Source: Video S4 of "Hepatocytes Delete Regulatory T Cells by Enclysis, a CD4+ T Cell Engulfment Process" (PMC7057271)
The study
The authors co-culture human lymphocytes with primary hepatocytes or hepatocyte-derived cancer lines, and use imaging to study how the two cell types interact and what becomes of the lymphocytes.

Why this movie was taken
It is part of the basic description of live T cells added to a layer of hepatoma cells (probably the human line Huh-7; the caption says only hepatoma). It is a confocal time-lapse shown as a 3D-rendered cross-section in IMARIS 8, seen from the side. Green is the hepatoma cell. Blue is probably dye-labelled T cells; the caption does not say, nor does it explain the red signal. The dyes are not named for this movie. The yellow and white lines appear to be the software's outline of the imaged volume. Single panel; scale bar 5 µm; the printed clock runs from 0 to about 1 h 57 min.

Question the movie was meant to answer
How do the hepatoma cell's surface and the T cell's position relative to it change, if at all, over time?

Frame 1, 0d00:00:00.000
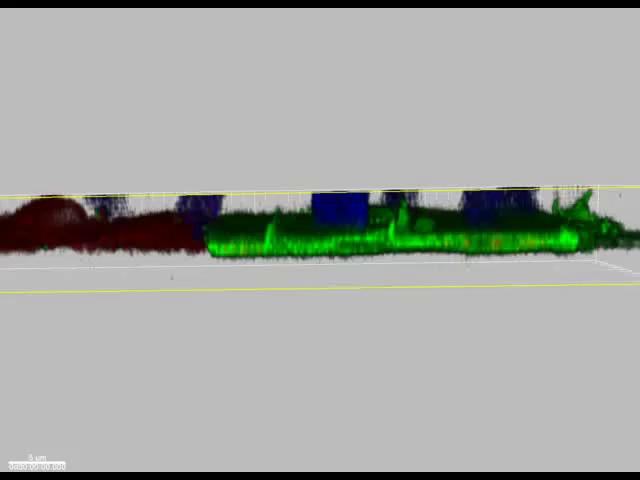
The hepatoma cell lies flat and spread beneath several T cells, with its upper surface already drawn up into protrusions. It is roughly 55–60 µm across and about 6 µm thick, taking scale from calibrated views of the same cells; the printed bar would make the T cells under 5 µm wide, so it probably applies to another depth of this perspective view. Its label forms a strong basal band, probably the lower and upper membranes of the flat cell where it is seen in section. Beside it lies a neighbour carrying the second signal, probably another hepatoma cell; specks of that signal also lie within the labelled cell. Other recordings in this study label the hepatoma cells with CD81-GFP and the dye CMTPX, so these two signals are probably membrane and cytoplasm.

In the liver, CD4+ T cells touch hepatocytes, and ICAM-1 helps early adhesion. Hepatocytes and hepatoma cells can also enclose live CD4+ T cells, with ruffles and lamellipodia, in a process named enclysis (PMC7247839). The experiment asks whether the hepatoma surface reshapes around a T cell, and whether that T cell stays on top, sinks in or leaves.

At time zero, the central T cell's lower end overlaps the hepatoma's upper layer, suggesting contact or a shallow indentation. Spikes 3–6 µm tall rise near it and at the cell's far edge; they could be actin-based probes or ordinary ruffles. The imaged volume cuts off the T cells' tops.

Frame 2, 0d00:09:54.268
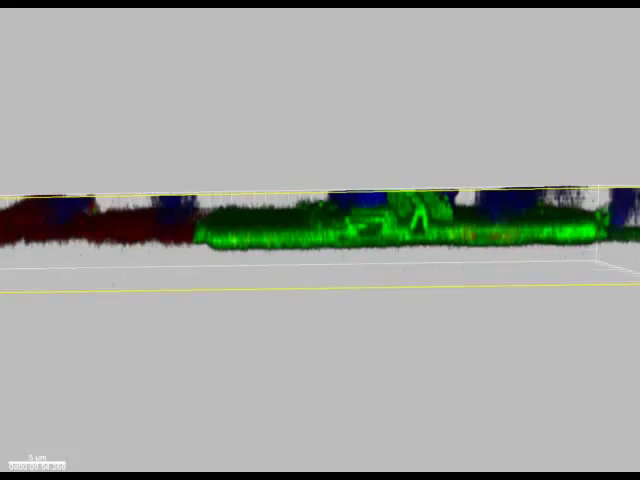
The hepatoma cell has rebuilt its upper surface within ten minutes, concentrating membrane beside the central T cell. The isolated spikes have gone or shortened, including the tall ones at its far edge, and a broad sheet about 10 µm wide now rises beside the T cell to the top of the imaged volume. Folds beneath and next to the T cell outline an arch and a box-like pocket. Seen from above in a companion view of the same recording, the sheet curves along one side of this T cell while the surface around the other T cells stays flat. Branched, Arp2/3-driven actin probably pushes up such sheets, as in ruffling or macropinocytosis. Their position suggests a local response to contact, but spontaneous ruffling remains possible.

The T cell has not clearly sunk: less of its lower end is visible, probably because hepatoma membrane now lies in front of it. It has shifted about 3 µm, whereas T cells over the neighbour sit several micrometres from their earlier positions, if they are the same cells, consistent with crawling. The hepatoma's strongly labelled base extends 2–3 µm farther at each end, suggesting modest spreading.

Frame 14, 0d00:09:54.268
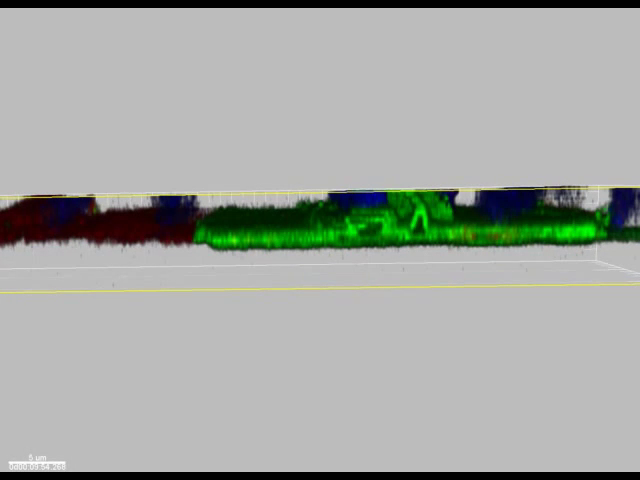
The hepatoma cell and the T cells show no new behaviour here, because the printed clock is still at 9 min 54 s and this is the same recorded moment held on screen. The tall sheet beside the central T cell, the arch and pocket below it, and the T cells over the neighbour are all unchanged. That sameness is not evidence that the sheet is stable or that the T cell is firmly attached, since no biological time has passed.

If the recorded time points are about ten minutes apart, as the clock so far suggests, individual ruffles could be missed. In other cells, actin-driven ruffles often rise and collapse within a few minutes, so the early spikes and the present sheet may be separate protrusions rather than one growing structure. A sheet that persists around this T cell at later time points would favour a contact response over spontaneous ruffling.

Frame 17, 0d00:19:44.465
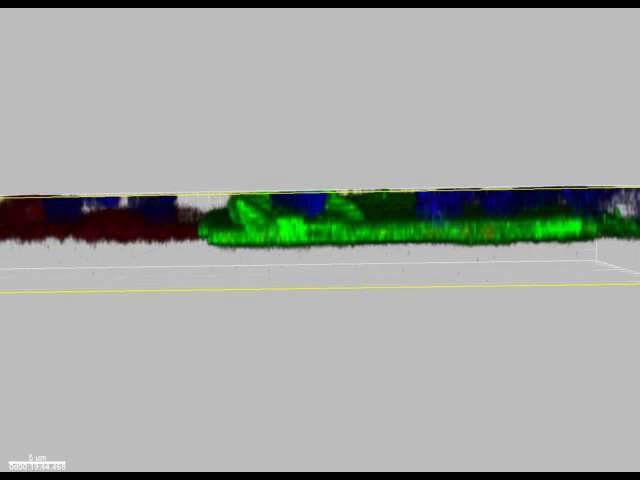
The hepatoma cell has dismantled its earlier sheet, arch and pocket and built new folds around a T cell about 10 µm closer to the neighbouring cell. This is probably the central T cell after crawling, though with ten minutes between time points it could be another. Two slanting folds now flank it on both sides, reaching or nearing the top of the imaged volume, and a strongly labelled block lies below, giving a cup-like outline. The T cell's visible lower end also reaches slightly deeper, close to the basal band.

Protrusions rebuilt beside a T cell at a new site strengthen the case for a contact response, perhaps local actin assembly following adhesion, over random ruffling. In a companion view from above, the folds join into a curved wall hugging one flank of this T cell, while the surface under the others stays low. The T cell's top remains bare, so this is an open cradle and not yet engulfment. The modest spreading noted earlier has not clearly continued.

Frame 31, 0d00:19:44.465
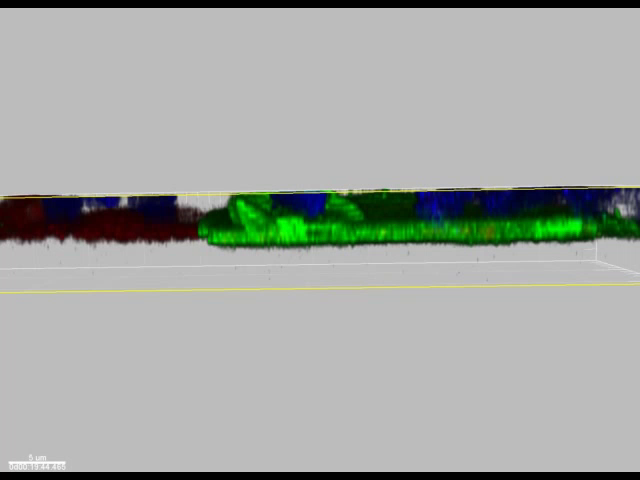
The hepatoma cell and the T cells show no new behaviour, because the clock still reads 19 min 44 s and this is the same recorded moment held on screen. The unchanged folds flanking the T cell therefore say nothing about how long they last.

The held view does allow a comparison within this one time point. The neighbouring cell also has T cells overlapping its upper surface, yet it shows only a low, rounded top and no comparable tall folds. If those T cells really touch it, contact alone may not be enough to raise such sheets; the hepatoma cell's state, or the adhesion strength of a particular T cell, could also matter. The neighbour's label is much dimmer, however, so thin folds there could go undetected. The next recorded time point will show whether the cup-like outline stays with its T cell or collapses as the earlier sheet did.

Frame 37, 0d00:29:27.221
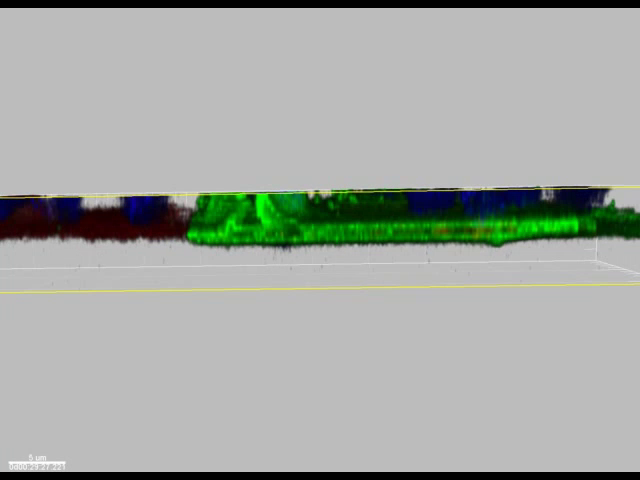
The hepatoma cell still holds the T cell it was flanking, now within a taller, fuller ring of folds. A steep curved fold reaches the top of the imaged volume where that T cell's lower end stood exposed, and beside it T-cell and hepatoma signals blend, as expected if a T cell is seen past a thin hepatoma sheet. In a companion view from above, the T cell sits just there, with folds round its sides and its top still bare. The membrane has therefore risen around it but has not been drawn over it.

A small patch of T-cell signal also appears just under the basal band, directly below the blend. It is probably vertical blur, and does not show passage through the cell.

Tall folds now extend about 5 µm farther toward the neighbour, whose side the hepatoma's base has approached by nearly 2 µm. A third rebuilding near this site favours sustained local actin assembly, while T cells elsewhere shift over much lower hepatoma surface, with no comparable bright folds.

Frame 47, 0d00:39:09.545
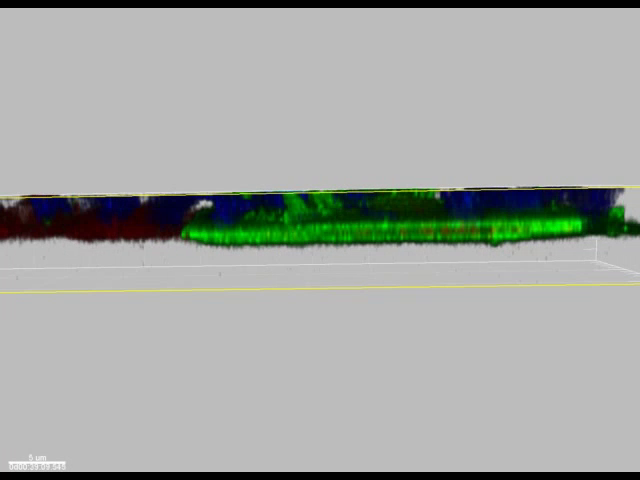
The hepatoma cell keeps its T cell cradled, but has taken down the extra folds on the side facing its neighbour. That margin now slopes down to a low edge. The remaining folds stand a few micrometres inward, and a companion view from above shows them as a crescent hugging the same T cell, which has hardly moved; its top is still bare. From the side it is largely hidden by its own folds.

The T cell that lies exposed just inside the margin is a different one. It stands nearer the margin without folds, its lower end almost at the basal band in this view. Contact alone therefore does not seem enough to raise folds; adhesion strength or the T cell's own state may matter.

The hepatoma's neighbour-facing edge has advanced about 1 µm more. Broad ruffling beside the T cell is thus giving way to folds that fit it, which suggests actin assembly confined to the contact. The T-cell patch beneath the base has gone, which argues against a stable process there. Another T cell also reaches deep at the border with the neighbour, perhaps probing the junction.

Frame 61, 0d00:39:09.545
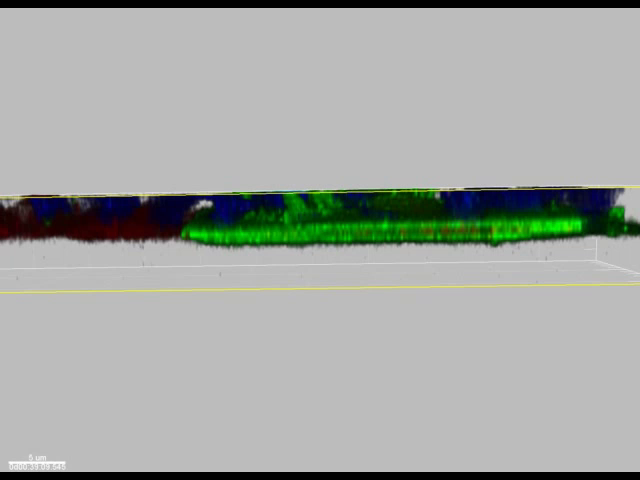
The hepatoma cell and the T cells show no new behaviour, because the clock still reads 39 min 9 s and this is the same recorded moment held on screen. The folds have not been shown to persist.

The held view does offer a comparison within one hepatoma cell. Several T cells overlap the half farther from the neighbour, yet the surface there stays low, close to the strongly labelled base, while tall folds stand only around one T cell nearer the neighbour. I earlier suggested that the whole cell's state might decide whether sheets form, but that cannot explain a difference within the same cell. Control at the single contact is more likely, perhaps through adhesion or actin-regulating signals such as Rac. Spontaneous ruffling can also be patchy, but it would not be expected to fit one T cell so closely. Some of the T cells over the low half may lie in front of or behind it without touching.

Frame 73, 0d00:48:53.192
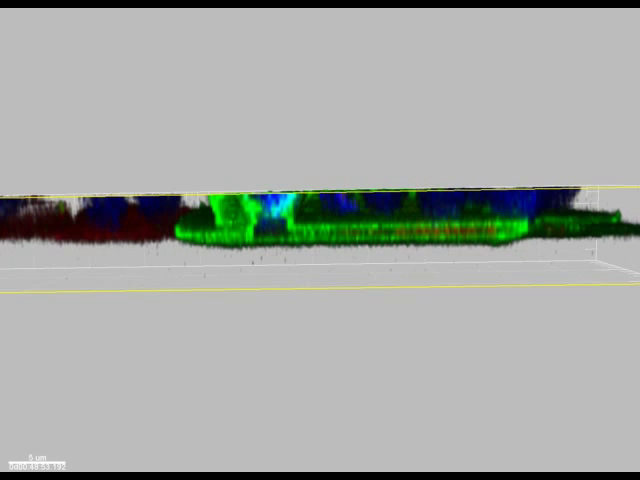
The hepatoma cell now closely flanks its T cell with walls. A broad column about 6 µm wide on the side facing the neighbour and a thinner fold opposite both reach the top of the imaged volume. In a companion view from above, these walls belong to a collar that now runs right round the T cell, with a frill on the neighbour-facing side, so the open cradle has become a cup. Between the walls the strongly labelled base is interrupted by a gap about 5 µm wide containing T-cell signal. It could be the cupped T cell pressing in, but a second T cell stands at the hepatoma's edge in the same line of sight, so the gap alone does not show depth. Higher up, the two signals overlap, as expected where thin hepatoma membrane covers the T cell's side.

Meanwhile the folds farther in have largely subsided, and the strong base now ends about 8 µm short at the far side, beyond which only a dim, thin layer remains. That end has probably retracted or thinned, although the dim layer could be another cell. The neighbour-facing edge has gained about 1 µm more.

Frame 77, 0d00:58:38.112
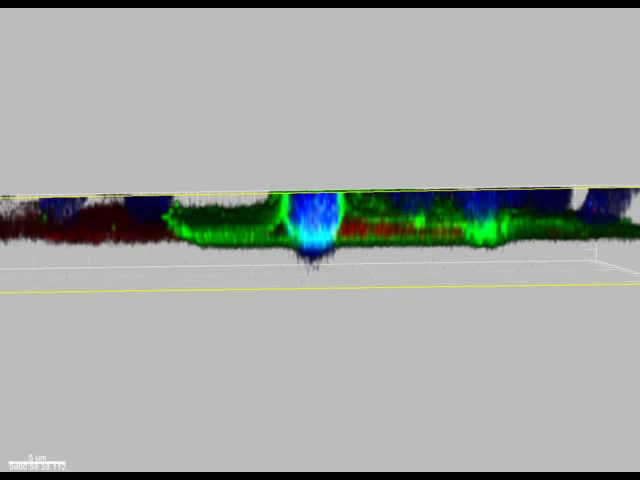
The hepatoma cell now holds a T cell in a deep, close-fitting cup. The T cell spans the hepatoma's full visible height, about 8 µm wide, between two thin bright rims that follow its sides. A companion view from above shows these rims as one complete, even ring, open at the top of the imaged volume, so engulfment is under way but not closed. The signals overlap strongly at the T cell's lower end, suggesting hepatoma membrane lines the floor. The T-cell signal below the base is probably vertical blur, as there should be substrate there.

This is probably the T cell from the earlier collar, now about 6 µm farther from the neighbour and much deeper. The broad column and frill have gone, so membrane and actin may have been reused in thin walls fitted by adhesion, unlike loose ruffles.

The second signal now sits against the cup, probably displaced cytoplasm. The hepatoma's neighbour-facing edge, now knobbly, has crept about 1.5 µm farther. Toward the far end, hepatoma signal has concentrated beneath another T cell, possibly a second contact site.

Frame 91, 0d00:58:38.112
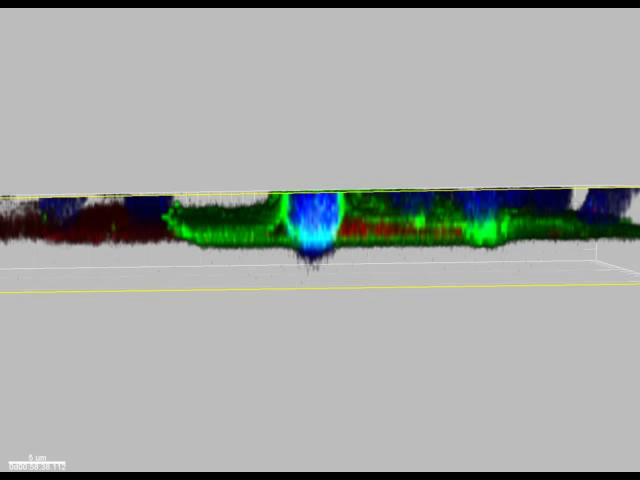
The hepatoma cell and its cupped T cell show no new behaviour, because the clock still reads 58 min 38 s and this is the same recorded moment held on screen. The cup's persistence is therefore still untested.

One earlier point needs softening: if vertical blur carries the T cell's signal below the base, it could also create the overlap I read as a membrane floor, so the side rims are the firmer evidence.

The hepatoma cell fits tightly only around this T cell. T cells overlapping the neighbour, including one beside the hepatoma's knobbly edge, have no bright rims. Selective adhesion, or a change in this T cell, could explain that. Nor is it clear which cell does the work. In entosis the inner cell pushes in by its own contractility, whereas in phagocytosis-like uptake the host raises membrane; the earlier folds favour some host activity, but both may contribute.

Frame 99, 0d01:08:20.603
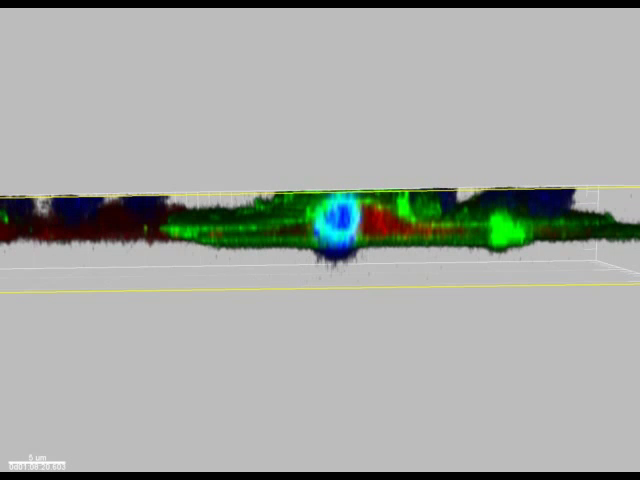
The hepatoma cell has narrowed its cup over the T cell. The open-topped rims have been replaced by a ring of overlapping hepatoma and T-cell signal, about 7–8 µm wide and almost as tall, with hepatoma signal above it in this view. The T cell has rounded up and lies about 4 µm farther from the neighbour, within the hepatoma's thickness. It is not yet closed: a companion view from above shows the T cell still exposed through an opening about 3–4 µm wide at the top of the imaged volume, where it was about 8 µm ten minutes before, within a broad, domed collar. The rim may have drawn inward, or the T cell may have sunk so that less of it reaches the top. Fusion of the rims would leave it in a membrane-bound vacuole.

The second signal now forms a wedge up to about 5 µm tall against the T cell, strengthening the idea that internal contents are being pushed aside. In neighbouring cells this signal fills the cytoplasm and spares a round nucleus, so the wedge is probably cytoplasm. The other hepatoma concentration has become a compact mass with little T-cell signal in it, so it may be internal rather than a second contact site.

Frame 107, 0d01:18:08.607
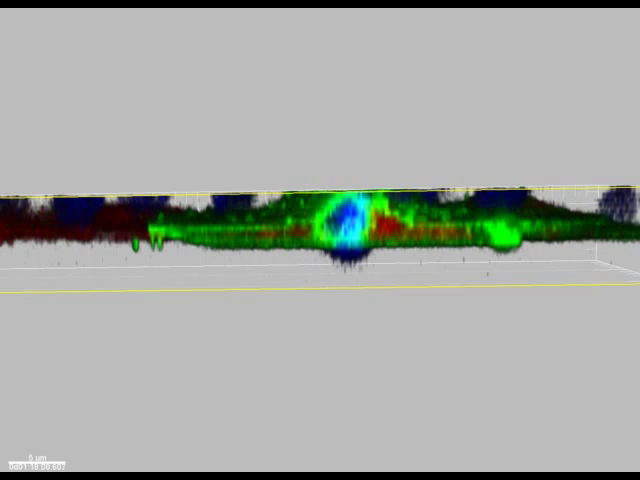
The hepatoma cell still holds its T cell ten minutes on, in a close-fitting surround that has lasted from one time point to the next. This differs from the earlier loose folds, which were rebuilt each time, and fits real internalisation. The T cell sits about 2 µm farther from the neighbour and is no longer evenly ringed: overlap is strongest on its far side, while on the neighbour-facing side a hepatoma rim stands slightly apart. It may be moving or changing shape inside a roomy pocket, and its label shows no obvious loss that would suggest digestion. Overlapping signal reaches the top of the imaged volume, and a companion view from above shows a small opening, about 3 µm wide, still exposing the T cell at the summit of a hepatoma dome.

The second-signal wedge has flattened slightly, with more of that signal on the neighbour-facing side too, perhaps as cytoplasm resettles. The compact hepatoma mass persists without T-cell signal, favouring an internal structure. At the border with the neighbour, the hepatoma edge has advanced about 2 µm, leaving it some 9 µm beyond its starting position, and bears short prongs, possibly filopodia. The cell has thus kept spreading while taking in its T cell.

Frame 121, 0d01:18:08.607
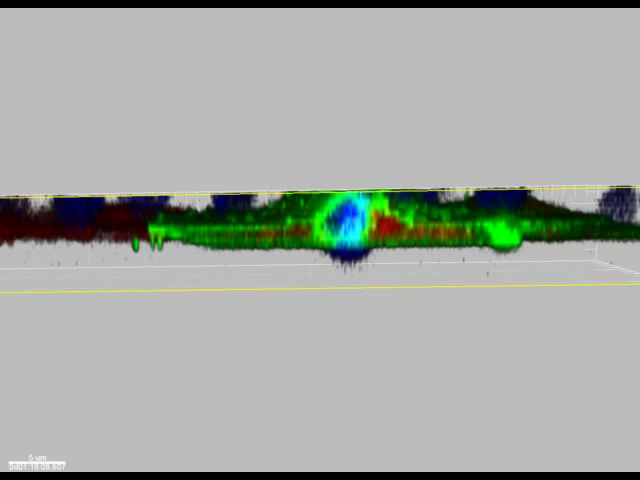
The hepatoma cell and its surrounded T cell show no new behaviour, because the clock still reads 1 h 18 min 8 s and this is the same recorded moment held on screen. It adds no evidence that the surround is lasting or sealed.

The held view does show why closure is hard to judge. The imaged volume reaches only about 6 µm above the hepatoma's base, less than the roughly 8 µm width of the T cell. Unless it is flattened, its upper part, and any membrane roof, could lie out of view, so the small opening seen from above may be where the top of the volume cuts through the T cell and not a true pore.

One earlier reading needs correcting: the prongs at the hepatoma's border point down, 1–2 µm below the neighbour's base, where substrate should be. They are therefore more likely small bright edge spots, perhaps adhesions or retraction fibres, stretched by vertical blur than free filopodia. The compact hepatoma mass also bulges below the base, consistent with such blur.

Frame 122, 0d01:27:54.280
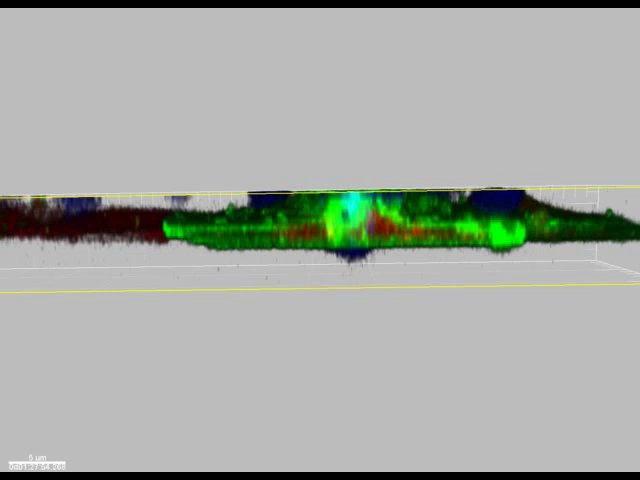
The hepatoma cell has kept its T cell in a cup, although the side view no longer shows a clear surround. Hepatoma signal now piles up about 3 µm wide on the neighbour-facing side, while overlap with the T cell is strongest near the top of the imaged volume and only patchy T-cell signal remains lower down. A companion view from above shows a smooth collar still complete around the T cell, whose top shows through an opening about 4–5 µm wide, and a companion section still cuts a ring. The apparent break-up is therefore more likely the T cell lying off-centre behind hepatoma membrane in this section than loss of the cup. The slightly wider opening could mean that the T cell has shifted upward a little or changed shape. The T-cell patch below the base persists in nearly the same place, which also argues that a deep T cell is still there. Sealing is not yet shown.

At the border with the neighbour, the hepatoma edge has pulled back about 2 µm to a blunt end and the prongs have gone, which fits released adhesions or retraction fibres. The compact mass persists but has become broader and more irregular.

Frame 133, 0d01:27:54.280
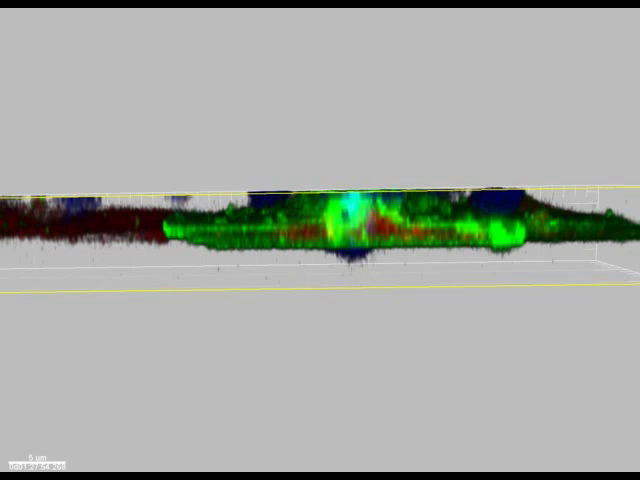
The hepatoma cell and its T cell show no new behaviour, because the clock still reads 1 h 27 min 54 s and this is the same recorded moment held on screen. It cannot show what becomes of the T cell.

The held view does weaken any escape reading. The second signal, probably cytoplasm, runs along the hepatoma's interior on both sides of the T cell but is interrupted where the T cell lies, as if a body about 6 µm wide still parts the internal contents. T-cell signal below the base also appears only beneath this site, and not under the T cell over the compact mass, whose lower end stops well above the base. Shallow T cells therefore do not cast such blur here, so this one probably still reaches deep. With its collar still complete from above, that fits a deep cup whose top may be open or merely cut off by the imaged volume.

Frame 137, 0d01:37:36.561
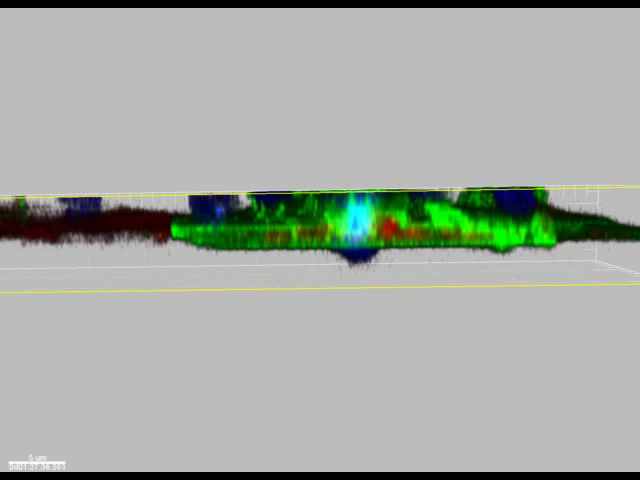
The hepatoma cell has probably closed over its T cell, about 40 minutes after the deep cup appeared. In a companion view from above, the opening that exposed the T cell at the last four time points has gone, and a smooth, continuous dome of hepatoma surface covers the site. In the side view the two cells look closely fitted: their overlapping signals form an upright core about 4 µm wide, strongest at mid-depth rather than near the top, and the hepatoma pile-up on the neighbour-facing side has gone. The T-cell signal has recovered and its patch below the base has enlarged, so escape and digestion both look unlikely. The T cell still lies close to the top of the imaged volume, so the roof must be thin, and a small pore could be missed.

At the far end, the strong hepatoma label extends about 5 µm farther and rises in a slanting fold, while dimmer folds flank a shallow T cell there. Renewed actin-driven spreading or ruffling could explain this, perhaps with early cupping. The compact mass has merged into this broader region, so my reading of it as an internal structure now looks weaker than mobile cortex or membrane. The neighbour-facing edge has drawn back about 1 µm more.

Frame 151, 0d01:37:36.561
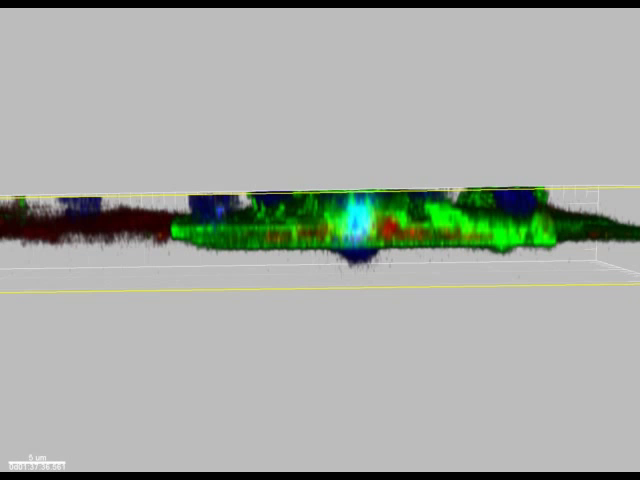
The hepatoma cell and its T cell show no new behaviour, because the clock still reads 1 h 37 min 36 s and this is the same recorded moment held on screen. The covering dome and the folds at the far end have not yet been shown to last.

The held view does qualify one earlier reading. The upright core about 4 µm wide is probably only the brightest part of the T cell, since its blur below the base is about 8 µm wide and the second signal is parted more widely than the core.

Hepatoma signal in that core is also stronger than in the cytoplasm beside it. An intact T cell in a vacuole should exclude hepatoma cytoplasm, so the excess fits membrane wrapped tightly in front and behind, especially if this label is a membrane protein such as CD81-GFP. Hepatoma label acquired by the T cell, or dye bleed-through, could add to it. Overlap alone therefore cannot prove enclosure; the surface closing over the T cell is the stronger evidence.

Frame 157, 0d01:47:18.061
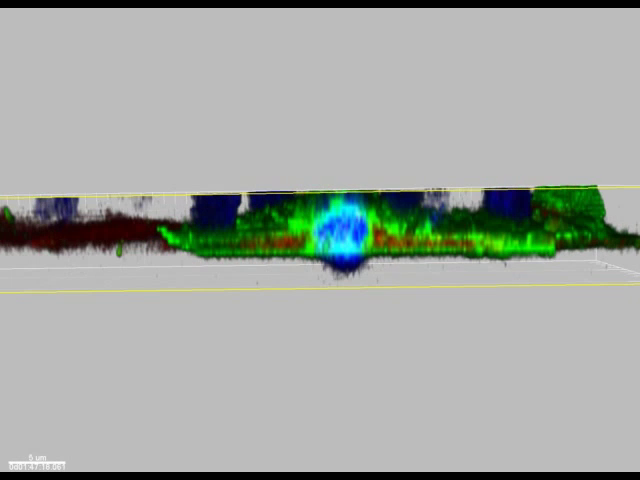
The hepatoma cell now contains a whole, rounded T cell, about 8 µm across. Overlapping signal forms a shell, while the T cell's interior shows less hepatoma signal. Simple dye bleed-through should be strong wherever the T-cell label is bright, so this pattern better fits wrapped membrane, although label transferred to the T cell's surface remains possible. The cell layer sits about 1 µm lower in the volume, exposing hepatoma signal above the T cell, and a companion view from above again shows hepatoma surface running unbroken over it. The roof has therefore lasted ten minutes. A pore too small to see could remain; in other work, vesicles holding non-regulatory T cells stayed connected to the outside (PMC7247839).

The second signal flanks the T cell on both sides, consistent with displaced cytoplasm. The compact mass and slanting fold have dispersed, so neither was a lasting structure. Beyond the strong base, a new sheet about 11 µm wide reaches the top without a T cell visibly inside, showing that ruffling need not mean uptake. At the opposite edge, a short process reaches about 2 µm farther over the neighbour's border, perhaps probing it.

